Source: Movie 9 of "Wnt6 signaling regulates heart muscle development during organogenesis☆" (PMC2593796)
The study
The authors lower or raise Wnt6 in Xenopus embryos and examine the heart by its outward appearance, tissue sections and marker gene expression. To raise Wnt6 at a chosen stage, they make transgenic embryos carrying Wnt6 and GFP under a heat shock promoter, and switch it on by heat treatment at stage 22.

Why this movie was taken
It is the control for two films of Wnt6-overexpressing transgenic embryos. It shows the heart area of one non-transgenic embryo at stage 42, anterior to the right, in a single panel. Whether this control was also heat treated is not stated explicitly. No fluorescent marker is described for this film, and the colours do not report any gene. Frame interval, playback speed and scale are not given, and no clock or scale bar is seen in the frames supplied.

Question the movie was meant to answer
What does the heart area look like in a control embryo at this stage, and what movement, if any, is seen there?

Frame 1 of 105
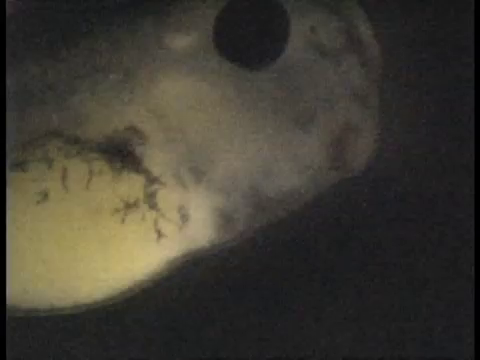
The heart of this stage 42 Xenopus tadpole lies in the ventral midline, in the pericardial cavity between the gill region and the yolk-rich gut. By this stage, a normal heart is known to have looped into sinus venosus, atria, ventricle and outflow tract. Pacemaker cells at the venous end start each beat, and the action potential spreads through coupled cardiomyocytes, where calcium entry drives contraction. Blood is thus pushed forward to the gill arches, head and body. Heat shock at stage 22 in the companion embryos raises Wnt6 shortly before heart muscle genes normally switch on, so the experiment tests how excess signal at that time affects the heart. This non-transgenic embryo supplies the reference.

The embryo looks well patterned: the eye is densely pigmented, the yolky belly still holds maternal reserves, and branched melanophores have spread over its upper and front surface. Just ahead of the pale front edge of the belly, dusky tissue fills the ventral heart area and is probably the ventricle and its blood, seen through translucent skin. Individual chambers cannot be separated with confidence, and a single frame cannot show whether the heart is contracting or filling. A beat should appear as repeated, local changes here while eye and melanophores stay put.

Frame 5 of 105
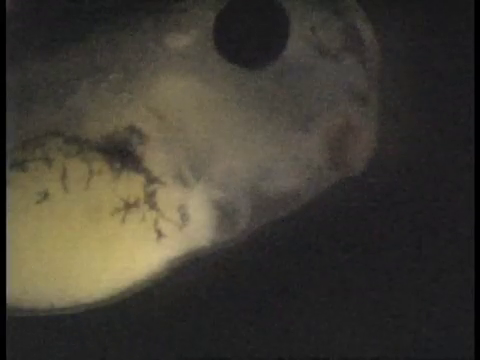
The heart is changing shape within its cavity, most likely as its ventricle fills. Over frames 1 to 5 the dusky tissue just ahead of the belly darkens into a rounded patch, and a pale, curved band sharpens along its front side. The band shifts slightly toward the head while the patch also widens toward the belly, so the enclosed space grows. The eye and belly melanophores hold their places, so this is local motion rather than the whole embryo shifting.

A chamber taking in light-absorbing blood as its cardiomyocytes relax would look like this, with the pale band as ventricular wall. Pericardial space exposed by a contracting wall is less likely, because the front wall should then draw back instead of advancing. At the upper rear edge, near where the venous inflow should lie, a dusky area between two pale streaks begins to clear by frame 5, perhaps an atrium starting to empty. The change has not yet reversed, so rhythm remains unproven.

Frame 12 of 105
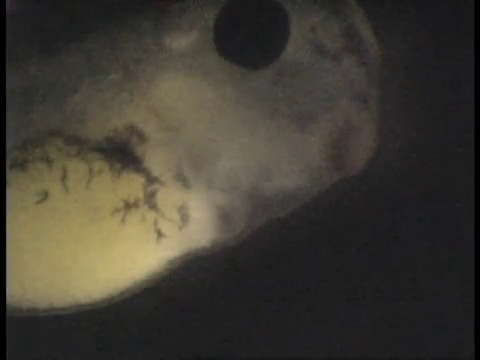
The ventricle probably contracts, which makes a beat more likely than a one-way shift. The pale wall stays around a large dark interior through about frames 9 to 10. In frames 11 and 12 the wall draws back toward the belly, pale tissue spreads into the dark patch, and the heart area becomes diffuse again. A chamber that expels blood while its muscle thickens would shrink and scatter more light in this way. The eye and belly melanophores stay put, so the motion belongs to the heart.

The inflow side moves on first. At its upper rear edge the dusky area between the streaks clears by frames 6 to 7, and a compact dark spot forms just behind it while the ventricle is still full. That order suits an atrium contracting before the ventricle, with the spot as blood held in the sinus venosus or a vein. The spot fades at frames 11 to 12, together with ventricular shortening, perhaps as its blood moves on into a relaxing atrium. Blood flow is not visible, and one return does not establish a regular rhythm.

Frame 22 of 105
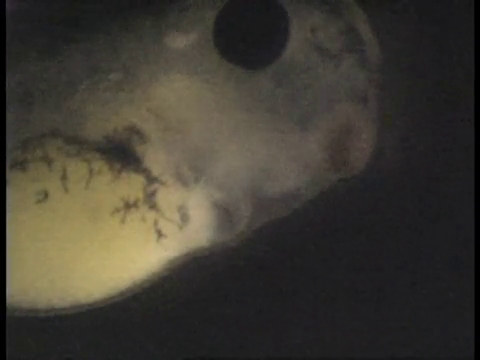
The heart repeats its change of shape, so this is now best read as beating. The ventricle finishes contracting by about frame 13 and stays small and diffuse through frames 15 to 17. It then refills: from frame 18 the dark interior re-forms, the front wall moves toward the head again, and by frame 22 a smooth, pale arc encloses a rounded dark chamber. The eye and melanophores again stay put. Corresponding stages recur about 17 frames apart, but two cycles cannot establish regularity, and the unknown frame interval prevents a heart rate.

The dusky area between the inflow streaks darkened as the ventricle shortened, stays dark while the ventricle begins to refill, and only starts to clear at frame 22. It is probably an atrium that fills during ventricular contraction, lets blood through as the ventricle relaxes, and then contracts to complete filling. The advancing wall makes the rounded state a filled ventricle and the diffuse state its contracted form, although the whole outline and blood flow are not resolved.

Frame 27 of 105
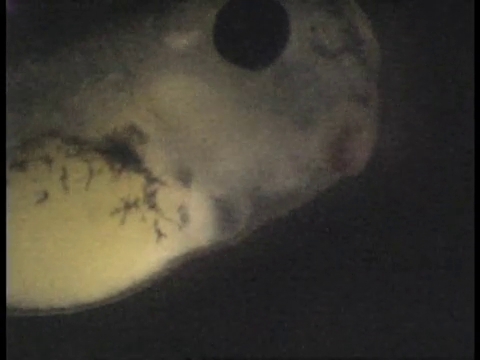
The ventricle reaches its fullest state and holds it, probably topped up by atrial contraction, then begins its second visible contraction. The dusky area between the inflow streaks clears over frames 22 to 24, and a compact dark spot forms just behind it. An atrium shortening would empty the forward area, and blood waiting upstream in the sinus venosus or a vein could make the spot. In ectotherms the sinus venosus is a pacemaker-bearing chamber that helps fill the atrium (PMC5532247).

The curved front wall keeps its forward position around a dark interior until about frame 26 and only starts to soften at frame 27. Atrial emptying thus precedes ventricular shortening by about four frames, as slow conduction between the chambers would produce. Both steps come about 17 frames after their counterparts in the first cycle, which supports a repeating, coordinated beat. Blood flow is not visible, so the inflow chambers are identified by position and order only.

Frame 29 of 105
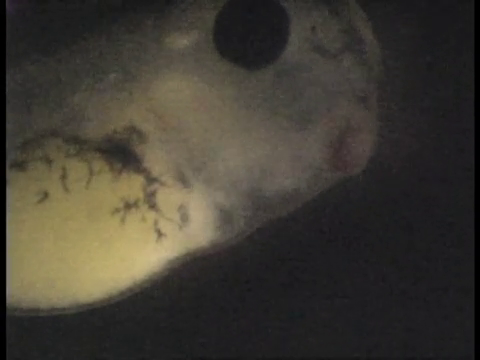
The ventricle is probably contracting and ejecting its blood. Between frames 27 and 29 its front wall draws back toward the belly, the dark interior shrinks and pales, and the arc loses its sharp outline. Both sides of the dark space close in together, which is what a shrinking chamber does; a heart that merely swung past would carry both edges the same way. Thickening muscle with less blood inside would scatter more light, giving the diffuse look.

The compact dark spot at the upper rear edge holds through frame 28, then thins by frame 29 to a slanting streak, while the area in front of it darkens again. That is probably blood passing from the sinus venosus into a relaxing atrium as the ventricle shortens. Its counterpart faded at frames 11 to 12, so the roughly 17-frame spacing holds here too. The ventricle's movement may also pull inflow tissue along, and flow itself is unseen.

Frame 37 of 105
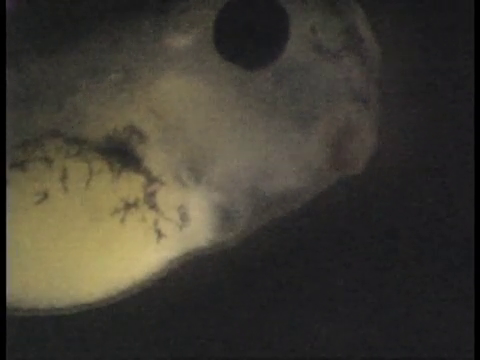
The ventricle probably completes its second visible contraction, rests small, and starts to refill. It remains diffuse and pale to about frame 34. A dark interior then re-forms against the belly and is clear by frames 36 to 37, with a faint pale wall in front that has moved back toward the head. The matching stages near frames 3 and 20 to 21 give a spacing of about 16 to 17 frames, so a third refilling now supports a fairly steady rhythm, presumably set by pacemaker cells in the sinus venosus.

On the inflow side, slanting pale streaks are distinct by frames 33 to 34 and enclose a dusky area that darkens further by frame 37. This is probably an atrium holding blood, with some passing through it into the relaxing ventricle. It has not yet cleared, so the early part of ventricular filling seems not to need atrial contraction. Blood flow is still unresolved, so the phases rest on the movement of the wall.

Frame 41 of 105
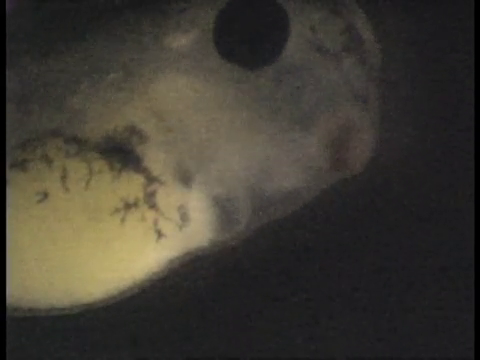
The atrium probably contracts and completes ventricular filling. Through frames 38 to 41 the ventricle's dark interior enlarges toward the belly, and its pale front wall becomes a clear arc, reaching its fullest form by frames 40 to 41. The dusky area between the inflow streaks stays until frame 39 and clears by frame 40. A compact dark spot replaces it just behind by frames 40 to 41.

Late ventricular growth coincides with clearing of the forward area, as expected if atrial cardiomyocytes shorten and push their blood onward. The rear spot may then be blood held upstream in the sinus venosus or entering vein, since the contracting atrium cannot take it in. This is the third time the sequence appears, again about 17 frames after the last, so both regions keep their order as well as their rhythm. Displacement of the atrial wall toward the head could contribute to the same pattern, since neither blood flow nor valve movement is resolved.

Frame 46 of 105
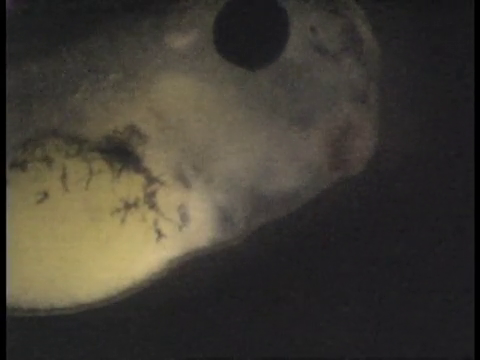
The ventricle probably begins its third visible contraction. Its curved front wall stays forward around a dark interior through about frame 44, then softens at frame 45. By frame 46 the wall has moved back toward the belly and the dark interior has shrunk, as expected when an action potential spreads through ventricular cardiomyocytes and calcium entry makes them shorten together.

The compact dark inflow spot lasts through frame 45, then narrows to a slanting streak at frame 46 as the area in front of it darkens. Refilling of the atrium therefore keeps step with ventricular shortening. Atrial relaxation would allow this, and the shortening ventricle may also tug the atrium open. The interval from clearing of the forward inflow area, near frame 40, to the start of this contraction is about four frames, the same as in the previous beat. The match to frames 27 to 29 again gives about 17 frames per cycle, supporting a steady rhythm, although flow remains unseen.

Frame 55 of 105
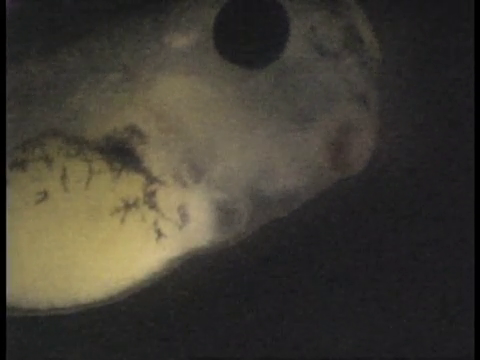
The ventricle probably finishes its third visible contraction, stays small for a few frames, and refills. It is diffuse and pale from frame 47 to about frame 51. A dark interior then returns at frames 52 to 53, and by frame 55 a pale, rounded wall encloses it, displaced toward the head again. That is again about 17 frames after the previous refilling, so the pacemaker's rhythm shows no visible drift.

The inflow streaks are sharp by frame 51, and a dark spot stands between them, most distinct at frames 53 to 55. This is probably an atrium still holding blood while some passes on to the relaxing ventricle. The compact rear spot has not yet formed, so atrial contraction probably still lies ahead. Filling that starts before the atrium empties would be passive, driven by venous and atrial pressure as ventricular muscle relaxes. Flow is still not resolved, so filling and ejection are inferred from wall movement.

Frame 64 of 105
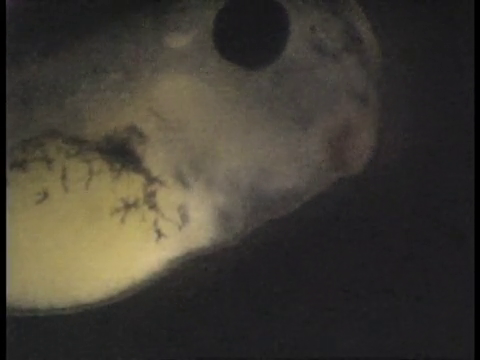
The ventricle probably finishes filling, pauses while full, and makes its fourth visible contraction. Its pale front wall is sharpest around the dark interior at frames 57 to 59. It softens by frame 61, and by frames 63 to 64 it has drawn back toward the belly, leaving diffuse tissue. Contraction again comes about 17 frames after its counterpart near frame 45, so the pacemaker still shows no visible drift.

The dark inflow spot of frame 55 gives way to slanting streaks by frame 57, and a second spot forms slightly farther back at frame 58, matching frames 24 and 41. An atrium contracting would clear the first spot, while blood retained upstream, probably in the sinus venosus, would form the second.

The rear spot persists through about frame 62 and thins by frames 63 to 64 as the ventricle shortens and the area in front darkens again. This suits blood passing into a relaxed atrium, out of step with the ventricle. Flow itself remains unseen.

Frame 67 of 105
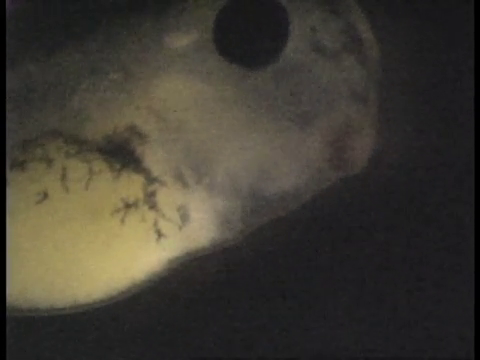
The ventricle probably stays contracted while the atrium holds its newly received blood. The ventricle region changes hardly at all from frame 65 to frame 67: it remains small, pale and diffuse, with its front edge drawn back and no dark interior yet re-formed against the belly. The fourth contraction has therefore ended its movement, but visible refilling has not started.

At the upper rear edge of the heart, distinct pale slanting streaks stand by frames 66 to 67 with dusky tissue on either side. They are probably inflow walls seen edge-on, separating a filled atrium in front from a narrower sinus venosus or vein behind. The same stage appeared near frames 15 to 17, 31 to 34 and 48 to 51, so the inflow side keeps the 17-frame rhythm. A ventricle that holds still when small could be in sustained contraction, as a long ventricular action potential would allow, or already slackening before blood enters. These cannot be separated without a view of valves or flow.

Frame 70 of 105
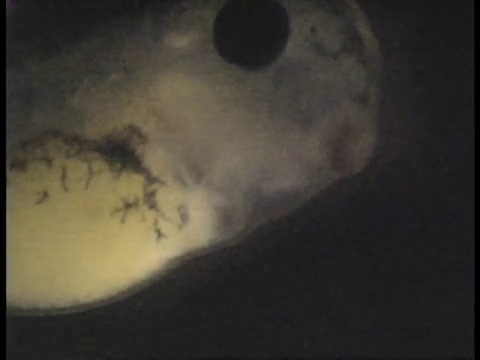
The ventricle probably begins to relax and refill after its fourth visible contraction. Its region is still diffuse at frame 68. It starts to darken against the front of the belly at frame 69 and more definitely by frame 70, while its front edge begins to move toward the head, though no clear pale arc encloses it yet. As calcium is cleared from ventricular cardiomyocytes, pressure should fall below that in the atrium and let blood in. This onset comes 17 to 18 frames after the one at frames 51 to 52, so pacemaker timing shows no clear drift.

The slanting inflow streaks stay distinct through frame 68, then the rear dark streak fades while a dark spot gathers farther forward, between the pale streaks, by frame 70. A similar forward spot appeared around frames 53 to 55, so it is a regular part of the cycle rather than chance. It is probably an atrium still filling from behind while it feeds the ventricle. Without visible blood flow, movement of atrial tissue cannot be separated from filling.

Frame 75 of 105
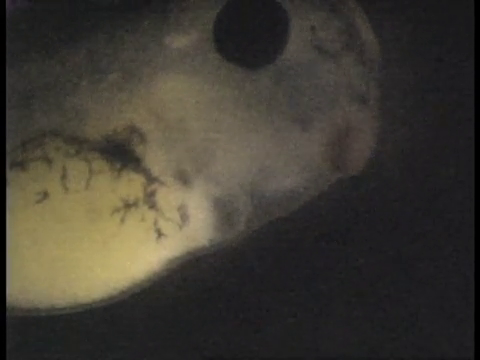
The ventricle probably completes its filling, with atrial contraction supplying the last part. Its dark interior widens and deepens from frame 71, and a pale wall, displaced toward the head, encloses it by frames 72 to 73. The interior continues to darken until frame 75, so filling takes about six frames in all and slows only near the end.

On the inflow side, the forward dark spot lasts through about frame 72 and breaks into slanting streaks at frame 73. By frame 75 a compact spot sits farther back, next to the belly melanophores, as at frames 24, 41 and 58. That keeps the spacing at 17 frames, with the pacemaker still steady.

The forward spot again vanishes before the rear one is complete, while the ventricle gains its last volume. An atrium shortening would explain all three changes: it loses its own blood, pushes that blood forward, and leaves venous blood held behind it. Chamber borders and blood flow remain unresolved, so the rear spot as sinus venosus is an inference.

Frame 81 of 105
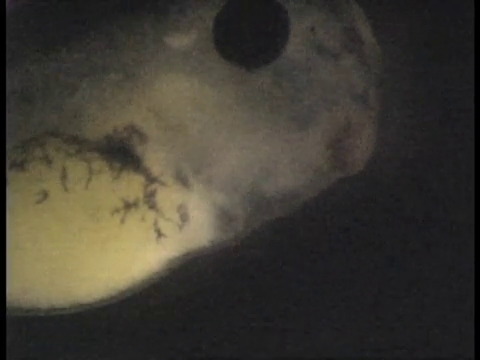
The ventricle probably pauses full and then makes its fifth visible contraction. Its pale front wall stays clear around the dark interior through about frame 78 and softens at frame 79. By frame 81 it has moved back toward the belly, and the dark interior is much smaller. The full state lasted about four frames, and most of the shrinkage takes about four more, whereas the preceding filling took about six. Emptying faster than filling is what active shortening of ventricular cardiomyocytes would give, compared with blood entering at low venous pressure.

The rear inflow spot stays compact through frame 78, then draws out into a slanting streak by frame 81 as the area in front of it darkens. This is consistent with blood passing forward into the atrium, not directly into the ventricle, since the ventricle is getting smaller. Contraction again comes about 17 frames after its predecessor, so the rhythm holds. Flow remains unseen.

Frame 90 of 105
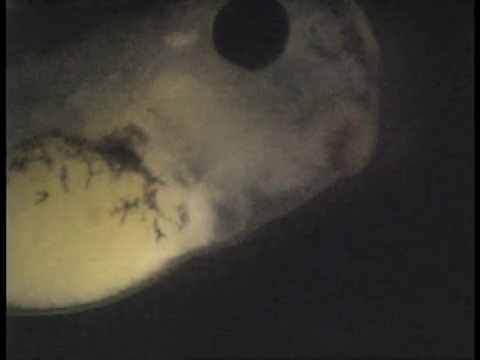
The ventricle probably finishes its fifth visible contraction, stays small, and refills for the next beat. Diffuse, pale tissue occupies the ventral heart area through about frames 85 to 86. A dark interior with a faint wall is forming by frame 87, and a smooth pale arc encloses it by frames 89 to 90, placed farther toward the head than the contracted edge. Refilling starts again about 17 frames after the last, so the pacemaker stays steady.

The enclosed interior shows no reliable blood-like tint compared with the contracted state. That does not exclude blood, because the layer is thin and compression blurs colour, but it leaves the growth of the walled space as the main evidence for filling.

Slanting inflow streaks are distinct by frames 83 to 84. A dark spot lies between them around frames 87 to 89, probably an atrium holding blood while the ventricle fills from it. The spot is giving way to streaks at frame 90, so atrial contraction has probably just begun; the compact rear spot has not yet formed.

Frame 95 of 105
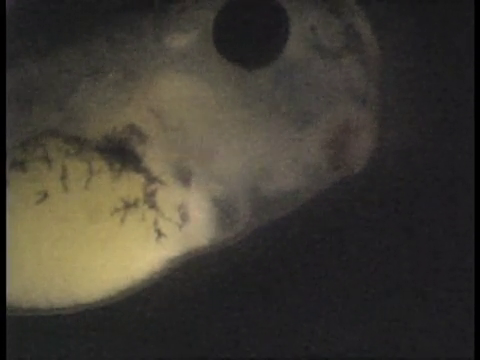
The ventricle probably reaches and holds its fullest state as the atrium contracts. The curved front wall stays forward around the dark interior through about frame 94 and softens slightly at frame 95, so the sixth contraction may be starting. Softening came near frames 78 to 79 in the previous beat, about 17 frames earlier, so the pacemaker still shows no clear drift.

On the inflow side, the streaks of frame 90 give way to a dark spot beside the belly melanophores by frames 91 to 92. It becomes compact by frame 93 and persists, as in the earlier cycles. By frame 95 it is distinctly redder than it was at frame 91, which supports blood collecting there, probably in the sinus venosus or a vein behind the contracting atrium. The larger ventricular interior lacks a matching tint, so clear pericardial fluid cannot be ruled out by colour alone. Its wall stands farthest forward at this stage, however, which fits a filled ventricle better than a contracted one. Blood flow is still not resolved.

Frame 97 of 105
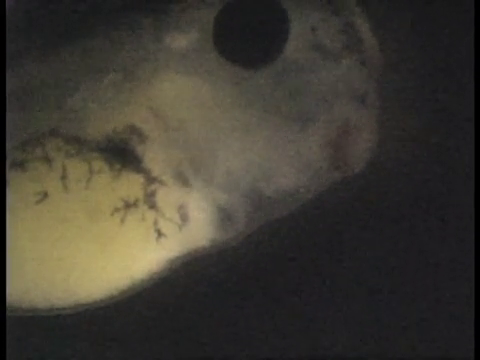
The ventricle probably makes its sixth visible contraction. The curved front wall can still be followed at frame 96. By frame 97 it has broadened into hazy pale tissue and moved back toward the belly, and the dark interior is smaller. Pale tissue closing in from the front while the belly-side edge advances is what thickening muscle around a shrinking lumen would look like.

The rear inflow spot is still compact at frame 96, then narrows at frame 97 to a slanting, paler streak that has lost much of its blood-like tint, while the area in front darkens. That fits blood passing forward into an atrium that has relaxed as the ventricle shortens, although flow is not visible. The matching stage came near frames 80 to 81, about 17 frames earlier, so the pacemaker rhythm and the order of the chambers hold.

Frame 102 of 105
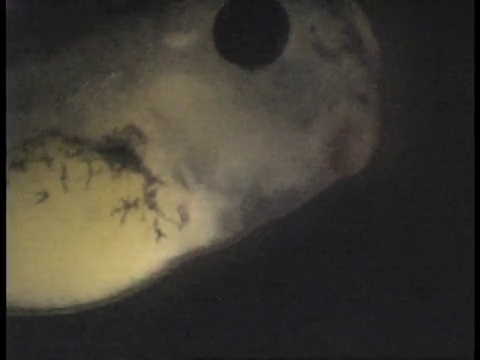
The ventricle probably completes its sixth visible contraction and stays small. The last of the front wall's clear arc and most of the dark interior are gone by frames 98 to 99, and pale, diffuse tissue takes their place against the belly. Over frames 100 to 102 the ventricle region barely changes, with its front edge drawn back, so ejection seems to be over and visible refilling has not begun.

At the upper rear edge, the blurred inflow spot gives way to a distinct pale slanting streak by frame 100, which persists to frame 102 with a dusky area in front of it. This is probably inflow wall between a narrowed sinus venosus and an atrium that has taken in blood during ventricular contraction. The stage comes about 17 to 18 frames after frames 83 to 84, so the pacemaker is still steady. A filled atrium next to a small ventricle would be ready to supply the next filling, although flow is unseen.

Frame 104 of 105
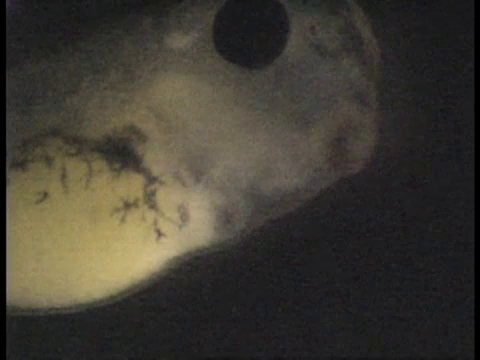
The ventricle probably relaxes and begins another filling. Its region starts to darken at frame 103. By frame 104 a small dark interior stands against the front of the belly with faint paler tissue ahead of it, and the front edge has moved toward the head, but no clear arc has formed yet. The coarser image grain at frame 104 makes finer texture unreliable.

On the inflow side, the slanting streak holds through frame 103, then breaks up as a dark spot gathers just in front of it. The forward spot appeared at the same stage near frames 70 and 87, so the 17-frame spacing and chamber order persist. It is probably an atrium holding blood and passing some to the relaxing ventricle, though displacement of atrial tissue remains possible.

Across the film, this control heart beats steadily: inflow emptying precedes each ventricular contraction, giving a reference for the Wnt6 embryos. Its heart rate and output remain unproven without a stated time scale or visible blood flow.

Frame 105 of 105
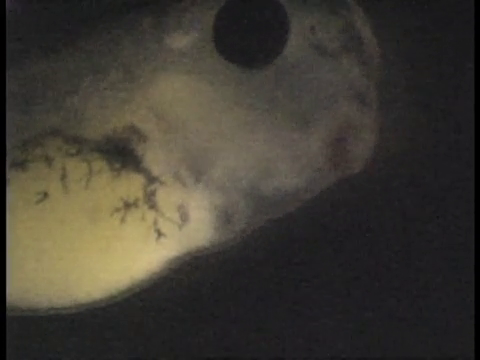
The heart changes little in this last step, so the film probably ends with the ventricle part-way through filling. The small dark interior against the front of the belly and the dark spot at the inflow side both persist in a cleaner image, so they were not just grain at frame 104. Paler tissue lies in front of the ventricle, but no continuous arc encloses it. In earlier beats the arc took a few frames to form as filling went on, so its absence does not suggest a failed beat.

Ventricular cardiomyocytes are probably relaxed, and the atrium still holds blood that its own contraction has not yet expelled. The film stops before the full state and the compact rear inflow spot, so a seventh contraction is not seen. Six complete contractions carry the evidence for a steady, coordinated control heartbeat; they do not show how well it pumps.

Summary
In a tadpole heart, pacemaker cells at the venous end are known to excite the atria first and the ventricle after a delay, pushing blood toward the gill arches. This stage 42 control heart beats throughout the film, while the eye and belly melanophores stay put.

The ventricle alternates between a rounded dark interior bounded by a pale curved wall (frames 24, 41, 58, 77, 93) and small, pale, diffuse tissue (frames 16, 33, 49, 66, 84, 101). The front wall stands toward the head in the walled state and draws back toward the belly, by about a tenth of the eye's width, as the interior shrinks. The walled state is therefore probably the filled ventricle and the diffuse state its contracted form. Six contractions occur, centred near frames 11, 28, 45, 63, 80 and 97, about 17 frames apart; the film ends during another filling.

At the upper rear edge, a dusky forward area, probably an atrium, clears as ventricular filling ends, and a compact dark spot, probably the sinus venosus or a vein, forms behind it. The ventricle contracts about four frames later. During contraction the rear spot fades and the forward area darkens again. Blood flow is unseen, so chamber identities are inferred.

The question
The control has a beating heart just in front of the yolky belly, with a rounded ventricle and a separately timed inflow region. The movie answers the movement part clearly: filling over frames 17 to 23, 35 to 40, 51 to 57, 69 to 75 and 86 to 91, each followed by contraction over frames 27 to 30, 44 to 47, 60 to 64, 78 to 82 and 95 to 100. It answers the appearance part only partly. Frames 24 and 58 show the curved wall well, against contracted frames 33 and 66, but individual chambers, valves and blood flow are not resolved. The companion control film, of a control-morpholino embryo, shows more of the ventricular outline and has the same pattern: dark when large, pale when small. No firm heart rate or output follows without a time scale. About one frame in six repeats its neighbour, so each beat spans about 14 distinct images; at 25 images per second, which is only a guess, that would be about 105 beats per minute. This is one embryo of uncertain heat treatment, so alone it says nothing about Wnt6's effect.

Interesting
First, clearing of the forward inflow area leads ventricular contraction by about four frames, a quarter of the cycle, in each of six beats. This suggests working conduction delay between atrium and ventricle. I am confident of the order, less so of the chamber identities. Calcium or voltage imaging could map the delay, and whether excess Wnt6 alters it.

Second, the ventricle empties faster than it fills: most of the shrinkage takes about three to five frames, filling about five to six, with pauses of about four frames when full and when small. Active shortening against slower entry of blood at low pressure would explain this. The pause when small could be sustained contraction set by a long action potential, with low confidence, because relaxation without filling would look the same. High-speed imaging of labelled blood cells with voltage recording would test it.

Third, the inflow area changes over in two parts, with the rear spot full when the forward area is empty and the reverse. This may be blood passing from sinus venosus to atrium, as the sinus venosus is known to help fill the atrium in amphibians (PMC5532247). Pulling by the moving ventricle is an alternative, because the rear spot fades just as the ventricle shortens. The redder tint of the rear spot at frame 95 modestly favours blood. Light-sheet imaging with labelled myocardium and blood would separate these.

